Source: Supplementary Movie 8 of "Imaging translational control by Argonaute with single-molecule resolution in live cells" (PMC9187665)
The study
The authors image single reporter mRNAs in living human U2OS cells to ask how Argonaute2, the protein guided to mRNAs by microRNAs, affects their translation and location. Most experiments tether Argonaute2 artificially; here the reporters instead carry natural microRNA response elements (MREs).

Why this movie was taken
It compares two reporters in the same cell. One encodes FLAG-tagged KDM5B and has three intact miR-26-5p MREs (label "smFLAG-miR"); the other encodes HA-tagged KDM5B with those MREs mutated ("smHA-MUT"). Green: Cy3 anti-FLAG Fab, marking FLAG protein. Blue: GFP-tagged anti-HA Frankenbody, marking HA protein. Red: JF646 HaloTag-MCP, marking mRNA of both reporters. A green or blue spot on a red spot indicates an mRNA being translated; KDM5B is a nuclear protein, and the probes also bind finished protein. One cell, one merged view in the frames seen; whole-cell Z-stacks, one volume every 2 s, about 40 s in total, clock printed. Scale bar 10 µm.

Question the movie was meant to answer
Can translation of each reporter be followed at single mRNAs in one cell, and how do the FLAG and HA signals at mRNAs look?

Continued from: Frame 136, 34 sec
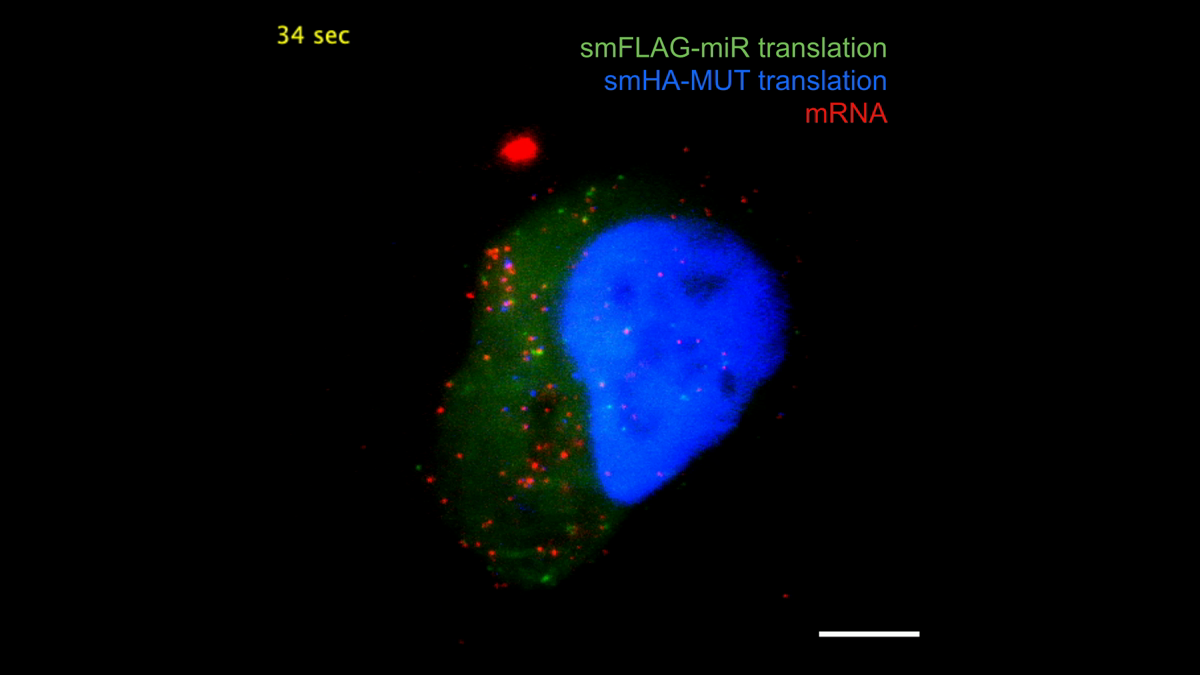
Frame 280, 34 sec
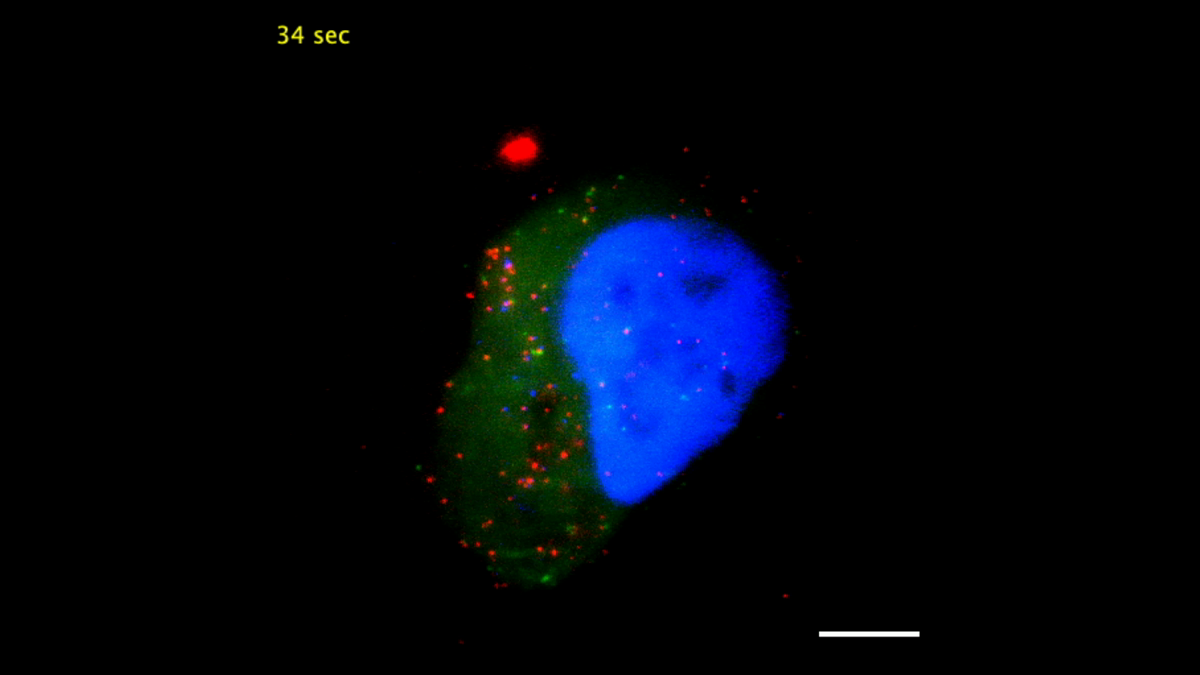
The cell has not moved on: this is the same 34-second moment with the labels removed. Even the mobile mRNAs at the cell edge sit exactly where they were, which living cytoplasm would not allow over even one 2-second step. The match therefore adds no evidence that the FLAG signal beside the nucleus, or any translation site, lasts longer.

At this late moment, a substantial minority of mRNAs still carry HA and fewer carry FLAG, beside many that show neither. Some of those without signal are probably silent, but others may be mutant-reporter mRNAs whose Frankenbody has bleached, so this state overstates how many are untranslated. The movie shows that both reporters can be followed in one cell for tens of seconds, but it does not measure how strongly miR-26-5p represses its target.

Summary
Ribosomes translating either reporter expose epitopes early, so FLAG or HA probe gathers on an mRNA while KDM5B is being made. Finished KDM5B carries its probe into the nucleus. HA protein is already abundant there at 0 sec, whereas Fab is only about 1.3 times brighter in the nucleus than in the adjacent cytoplasm. About a hundred single mRNAs dot the cytoplasm. Of 76 followed from 0 to 14 sec, 28 carry HA and 9 carry FLAG; many show neither. From 0 to 34 sec, most sites persist. The mRNA near the nuclear rim keeps its FLAG even while drifting after about 22 sec, and another near the cell margin moves over more than a micrometre with its FLAG. Such persistence is expected because a ribosome needs minutes to finish KDM5B. The cytoplasmic HA haze fades most steeply in the first seconds, and clear HA spots fall from about 37 to 22. Debris outside the cell loses its HA-channel signal too, so bleaching explains much of the loss. mRNAs of the inner cytoplasm stay confined while those at the margin rearrange. One mRNA at the margin loses its HA after about 18 sec for unclear reasons; otherwise no translation site clearly starts or stops. Later rounds of the movie replay these same 34 seconds.

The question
Yes for following both reporters, only partly for comparing them. FLAG and HA sites coexist at 0, 14 and 34 sec, and the best of each travel with their mRNAs. FLAG appears as a few compact spots overlapping mRNA; HA appears as about three times as many spots, shifted from mRNA by a constant 0.2 µm that is channel misalignment. The brightest FLAG spot, beside the nucleus, is centred about 0.3 µm from an MCP spot that carries HA, so it is not the cleanest FLAG site. The opening seconds are the fairest comparison, and their excess of HA sites, like the weak nuclear enrichment of Fab, is compatible with miR-26-5p repression. It does not prove repression, because MCP marks both mRNAs alike and expression or probe supply may differ. Ribosome attachment was not tested here, for example with puromycin, and one cell over 34 seconds gives no repression strength.

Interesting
First, HA is commoner on mRNAs deep in the cytoplasm (15 of 25 more than 6 µm from the visible edge) than near the margin (7 of 31 within 3 µm), whereas FLAG-bearing mRNAs are at least as common near the margin (6 of 31 against 2 of 25). The two reporters may be translated in different regions, or thin cytoplasm may make HA harder to detect. Confidence is low, since the counts are small; mapping translated fractions by position in many cells, with reporter-specific RNA labels, would test it.

Second, a bright FLAG signal stays against an HA-bearing mRNA beside the nucleus for 34 seconds. Two mRNAs may share a translation cluster or an organelle attachment, or a FLAG protein cluster may be trapped there. Confidence is low: earlier work with two different reporters found no co-localized translation sites (PMC6610143). Three-dimensional tracking, organelle markers and comparison with randomised positions would help.

Third, anti-FLAG Fab forms elongated streaks at the far tip of the cytoplasm at 0, 14 and 34 sec, unlike round translation sites. In the study's puromycin movie, similar Fab streaks beside the nucleus remain after the compact FLAG spots vanish, so such streaks are probably not nascent chains. Fab or FLAG protein may associate with filaments or membranes. Confidence is moderate for the streaks, low for the cause; Fab-loaded cells without reporter, plus actin and organelle markers, would distinguish these.

